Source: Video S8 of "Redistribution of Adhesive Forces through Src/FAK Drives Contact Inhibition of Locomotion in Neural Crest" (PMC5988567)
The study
The authors culture cranial neural crest cells from Xenopus laevis embryos on fibronectin and film pairs that collide. They study the adhesions of these cells to the substrate and to each other, and the forces they carry, using inhibitors, traction measurements and laser ablation.

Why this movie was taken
It is one of a set comparing laser cuts at different places in colliding cells. The two cells in contact are treated with PF-573228, an inhibitor of FAK (focal adhesion kinase). The laser is aimed at the cell-cell adhesions for 30 s from time 0. Top panel: membrane RFP in grey, which outlines the cells; the paper identifies the cell-cell contact by its stronger membrane signal. Bottom panel: bright field of the same field. Frames are 30 s apart, 60x lens; the clock (min:s) runs from 00:00 to 04:00. The sequence plays twice, and a yellow box marks the ablated area on the second pass. Scale bar length is not stated for the movie.

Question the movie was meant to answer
What happens to the contact between two FAK-inhibited cells, including its length, during and after laser ablation there?

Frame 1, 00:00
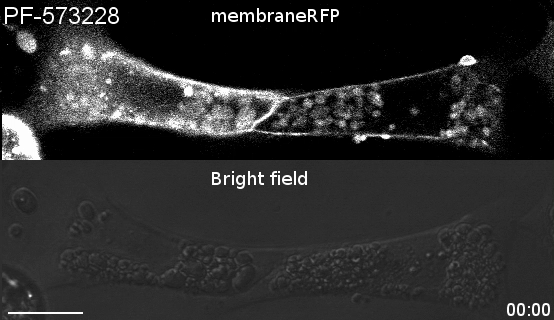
Two cranial neural crest cells have collided and are now joined end to end by a single cell-cell junction, with the laser cut just beginning. Membrane RFP outlines both cells and is strong along an oblique, unbroken line across the narrow waist between them, where the two plasma membranes lie against each other. Each cell broadens away from this contact into a flattened outer end, probably a spread lamella gripping the fibronectin. Refractile yolk platelets, the maternal food store of Xenopus embryonic cells, fill much of both bodies in bright field.

In neural crest generally, collision builds N-cadherin junctions, matrix adhesions near the contact are lost, and the cells repolarise and pull apart. FAK, acting with Src, promotes turnover of integrin-based adhesions, so PF-573228 would be expected to preserve substrate anchorage near the junction and leave less of the load on the junction itself. Cutting the contact tests this: a junction under tension should change abruptly in length or the cells should recoil, whereas a lightly loaded one should barely move.

The pair looks stretched, with inward-curving free edges that suggest cortical tension between anchored ends, but shape alone cannot say how much force crosses the junction. For now the contact appears intact.

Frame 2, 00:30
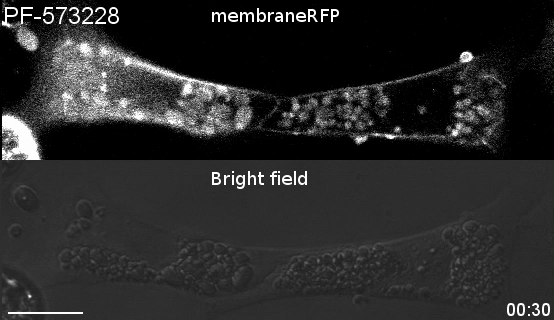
The cells have not sprung apart after 30 s of laser exposure, suggesting that little stored tension was released across their junction. The strong membrane RFP signal at the contact has largely gone, but a faint oblique line still spans the waist in nearly the same place and at about the same length. Both cells keep their stretched outlines and spread outer ends, the yolk beside the contact has barely moved, and bright field shows no gap opening.

The dimming extends along the neighbouring free edges, so bleaching probably accounts for at least part of it, and lost signal alone cannot prove that adhesion was cut. If the laser did disrupt the adhesions, the lack of recoil fits FAK-inhibited cells whose retained matrix adhesions carry most of the load, as in the prediction above. An incomplete cut would look similar, so the following minutes matter: a delayed separation or shortening would weaken the low-tension reading.

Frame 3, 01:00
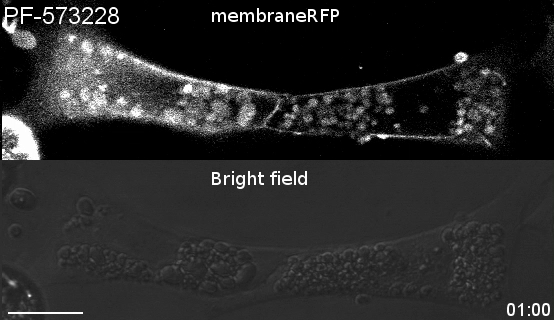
The two cells remain joined in the first half-minute after the laser stops, and membrane RFP returns along their contact as a thin, continuous oblique line across the waist. The contact is not quite static: its lower end has crept further toward the right-hand cell, so the line stands steeper and spans about 85% of its starting length. The same boundary shifts in bright field, so fading of the ends is not the whole explanation. The creep is slow and bright field shows no gap; the facing yolk masses keep their spacing, while the right cell's outer yolk edges slightly outward.

The neighbouring free edges that dimmed regain signal in step with the contact, which strengthens the bleaching explanation. Unbleached membrane RFP probably diffused in along the plasma membranes, which is plausible within 30 s, though membrane repair or a slight focus change could contribute.

The recovered line shows that the membranes still lie together, but does not report whether the cadherin-based adhesions were cut or survived. A small, gradual shortening could be weak relaxation after the cut or drift that was already under way; no frame before the laser separates these. The absence of separation still fits a lightly loaded junction between FAK-inhibited cells held by their matrix adhesions, with an incomplete cut the main alternative.

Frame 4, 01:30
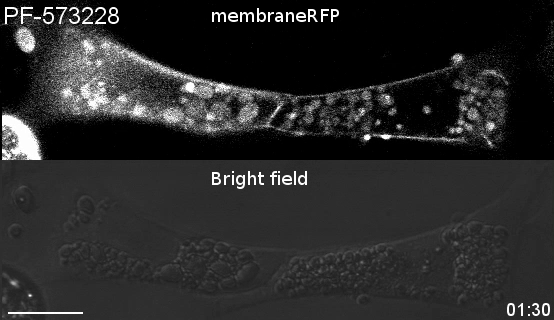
The pair stays joined a full minute after the laser stopped, but the contact is still shortening slowly. Membrane RFP along the junction is a little crisper than 30 s ago, and its lower end has crept further toward the right-hand cell, leaving the visible line at roughly three-quarters of its starting length. The upper end is faint where it meets the free edge, which makes the length uncertain, but bright field shows the same shift of the lower end. The yolk on either side of the contact has not drawn apart, so the cells are not recoiling from each other. The left cell's lower outer margin has begun to move inward slightly, while the right cell's outer end stays spread.

The sharper line probably reflects continued refilling by mobile membrane RFP and close apposition of the two membranes, though it cannot show whether cadherin bonds survived or re-formed. In Drosophila tracheal cells, recoil after laser cutting is followed for about 90 s to reach its plateau (PMC10366990), so a weak relaxation could still be playing out here; slow active reshaping of the two cells would look the same. Either way no large stored tension has pulled the pair apart. This still fits load being borne by matrix adhesions under FAK inhibition, but does not exclude an incomplete cut.

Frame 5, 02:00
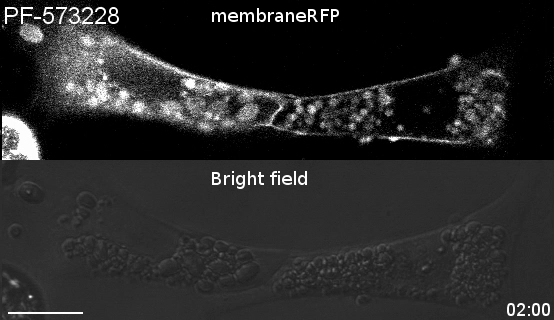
The two cells are still joined 90 s after the laser stopped, and the slow creep of the contact is levelling off. The lower end of the membrane RFP line has barely moved since 01:30, and its oblique face spans about two-thirds of its starting length. The line is stronger, and an angle now shows at its upper end, where the face turns into the left cell's upper shoulder. A similar corner was present before the laser pulse, and the shoulder lay inside the treated zone, so refilling of bleached membrane probably brings it back into view. The face itself is no more curved than at the start.

The angle therefore says little about slackness of the junction. It fits a blunt left-cell tip set against the right cell, with part of the shoulder perhaps also flanked by the right cell's thin upper margin; counting that shoulder as contact would bring the total length nearer its starting value.

For force across the junction the evidence remains the absence of separation: the facing yolk masses have not drawn apart. The outer ends are not both still, however. The left cell's lower outer margin and the yolk behind it are moving sideways, toward the pair's concave upper edge, as its outer end swings. Retained matrix anchorage near the contact remains a good fit, and an incomplete cut remains possible.

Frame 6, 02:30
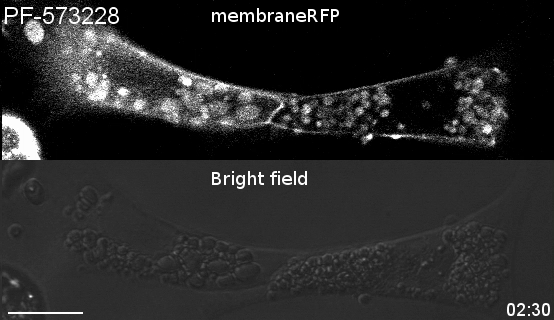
The pair remains joined two minutes after the laser stopped, and its contact has stopped shortening. Membrane RFP still runs in one continuous line, with its oblique face about as long as 30 s ago, roughly two-thirds of the starting span, and with the same corner where it meets the left cell's upper shoulder. The shoulder and face keep brightening together, as expected if unbleached membrane marker is refilling the treated zone.

The larger movement is away from the junction. The left cell's outer yolk continues to swing sideways toward the pair's concave upper edge, and its lower outer margin follows, so this end is shifting its footing on the fibronectin rather than staying fixed. A change in protrusion or matrix adhesion at that end could do this; neither is labelled. At the contact, the left cell's foremost platelet lies slightly closer to the junction than at the start and the right cell's yolk reaches slightly closer to its lower end, so the yolk masses are not retreating as they would if the cells were recoiling.

The contact thus holds while one cell moves its far end, consistent with anchorage near the junction under FAK inhibition, but this interval cannot establish whether the adhesions were fully cut.

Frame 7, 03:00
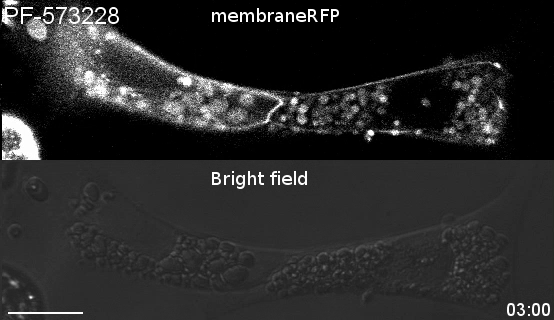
The junction stays intact and keeps its recent length two and a half minutes after the laser stopped, while the left cell rearranges behind it. Membrane RFP marks the contact as a continuous, slightly stronger line spanning about two-thirds of the starting distance, with the corner at the left cell's upper shoulder now bright. Shoulder and face keep gaining signal together, which points to marker refilling rather than a new change in the adhesion.

The left cell's foremost large yolk platelets have drawn back, widening the yolk-poor cytoplasm beside the contact, but the junction has not followed them and the right cell's yolk still lies close on its side. At the same time the left cell's outer yolk keeps swinging sideways toward the pair's concave upper edge and its lower outer margin withdraws faster than before. The yolk is therefore not moving away from the junction as one mass, as whole-cell recoil would require. Cytoplasmic flow or cortical contraction accompanying the shift of the outer end is more likely.

The contact stays put although the left cell is visibly changing shape, still consistent with matrix anchorage near it under FAK inhibition. How completely the laser cut the adhesions remains unknown.

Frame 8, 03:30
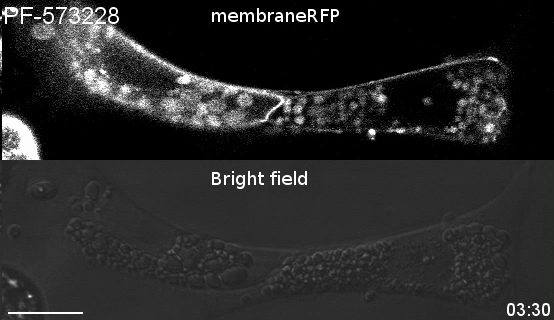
The junction still holds three minutes after the laser stopped, with no late shortening or separation. Membrane RFP along the contact is a little stronger and runs unbroken across the waist; its face spans roughly three-quarters of the starting length, a slight gain that is within the uncertainty of its ends. The left cell's upper shoulder is brighter too, while the same edge farther from the treated zone has changed much less, so the gain probably reflects marker refilling rather than a build-up of adhesion at the contact.

The left cell's foremost yolk has stopped drawing back, which favours a local cytoplasmic rearrangement over the start of recoil. Its outer end keeps moving: the yolk there swings farther toward the pair's concave upper edge and the lower outer margin goes on withdrawing. Below the junction, a small platelet-like body now lies in a thin margin that bright field has shown beneath the left cell's tip since the start. That margin is continuous with the right cell's lower edge, so right-cell yolk has probably entered it, though a loose body cannot be ruled out.

The lasting contact is consistent with matrix adhesions carrying the load under FAK inhibition. An incomplete cut or re-formed cadherin bonds could also explain it.

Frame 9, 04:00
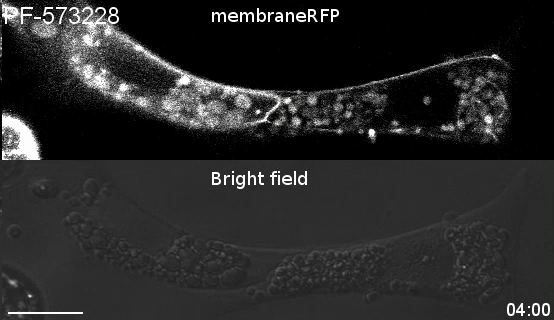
The pair ends the movie still joined, three and a half minutes after the laser stopped, having neither sprung apart nor lost its contact. Membrane RFP runs unbroken across the waist, its oblique face spanning about 70% of the starting distance, and from its lower end a line traces back along the left cell's underside. Two yolk-like bodies lie beside that lower end in bright field, within the thin margin that runs from the right cell beneath its neighbour's tip. The margin has been there from the start, so what is new is probably right-cell yolk moving into an existing overlap rather than a fresh protrusion, although focus could also reveal more of a sloping contact.

The left cell's outer end is far from still. Over the movie its lower outer margin has withdrawn by about half a scale bar and its yolk has swung sideways with it, while the right cell's outer end remains spread. The junction dimmed, refilled and shortened moderately during the first two minutes, then held while the left cell moved its far end. That fits little tension across it, with matrix adhesions retained under FAK inhibition probably carrying the load. The movie shows neither those adhesions nor cadherin, so an incomplete cut or rapid re-adhesion remains possible, and comparison with uninhibited pairs is needed.

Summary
Two FAK-inhibited neural crest cells stay joined throughout a laser challenge to their cell-cell contact. At 00:00, membrane RFP marks a strong oblique junction across the waist of a stretched pair. By the end of the pulse at 00:30 the contact has lost most of its signal, but the cells do not spring apart. The line returns by 01:00 and regains most of its strength by 03:30. The left cell's upper edge within the treated zone dims and recovers in step, while the same edge outside changes little, so bleaching and refilling by mobile membrane marker explain much of this.

The cells are not static. In the first 90 to 120 s the lower end of the contact creeps toward the right cell, whose outer yolk shifts slightly outward. The left cell's outer yolk swings sideways throughout, and its lower outer margin withdraws by about half a scale bar by 04:00.

In other cells, loss of FAK or Src leaves stable matrix adhesions through defective turnover (PMC2653743). Retained adhesions near the contact could therefore carry load that the junction would otherwise bear, explaining the missing separation. Neither those adhesions nor force is visible here.

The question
The contact persists during and after ablation: the cells do not separate, the facing yolk masses do not spring apart, and the contact does not collapse. Its length is only moderately stable. The oblique face measures about 93% of its starting span at 00:30, 86% at 01:00, 74% at 01:30 and 65% at 02:00, then stays between about 65% and 77% to the end. End placement is uncertain by nearly a tenth of the starting span, but bright field shows the same shift of the lower end. If the left cell's upper shoulder, partly flanked by the right cell's margin, is counted as contact, the later total is nearer the starting value.

The shortening is slow and levels off. It could be weak relaxation after the cut or active reshaping already under way; there are no earlier frames. Persistence is clear, but how completely the adhesions were cut is not: in another system, laser power too low to cut bleaches without severing (PMC10366990). Low tension is inferred without an uninhibited ablated pair. In a companion movie, a FAK-inhibited pair cut beside the contact, at its matrix adhesions, narrows at the waist and the right cell's outer end draws in by 04:00. That single pair shows what a clear mechanical response can look like, and fits matrix adhesions holding load.

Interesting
First, the contact seems to kink from 02:00, but its face is no more curved than at 00:00. The angle is the corner between the face and the left cell's shoulder, already present before the cut and probably made visible again by refilling. I am fairly sure it is not evidence of slack. Z-stacks with labelled cadherin would show where adhesion ends.

Second, the left cell's outer end swings sideways and its lower margin withdraws while the junction holds. The movement is clear; whether it is repolarisation, loss of matrix adhesion or unrelated migration is unknown. Imaging a focal adhesion marker before and after the cut would test this. On the right cell, a rounded body on the upper free edge moves toward the contact until about 02:30 while one on the lower edge moves outward, perhaps by cortical flow.

Third, a thin margin continuous with the right cell lies beneath the left cell's tip from the start, and yolk-like bodies appear in it from 03:30. Right-cell yolk probably enters an existing underlap. I have moderate confidence in the margin and less in the ownership of the bodies. Differently labelled cells imaged in three dimensions would settle it.

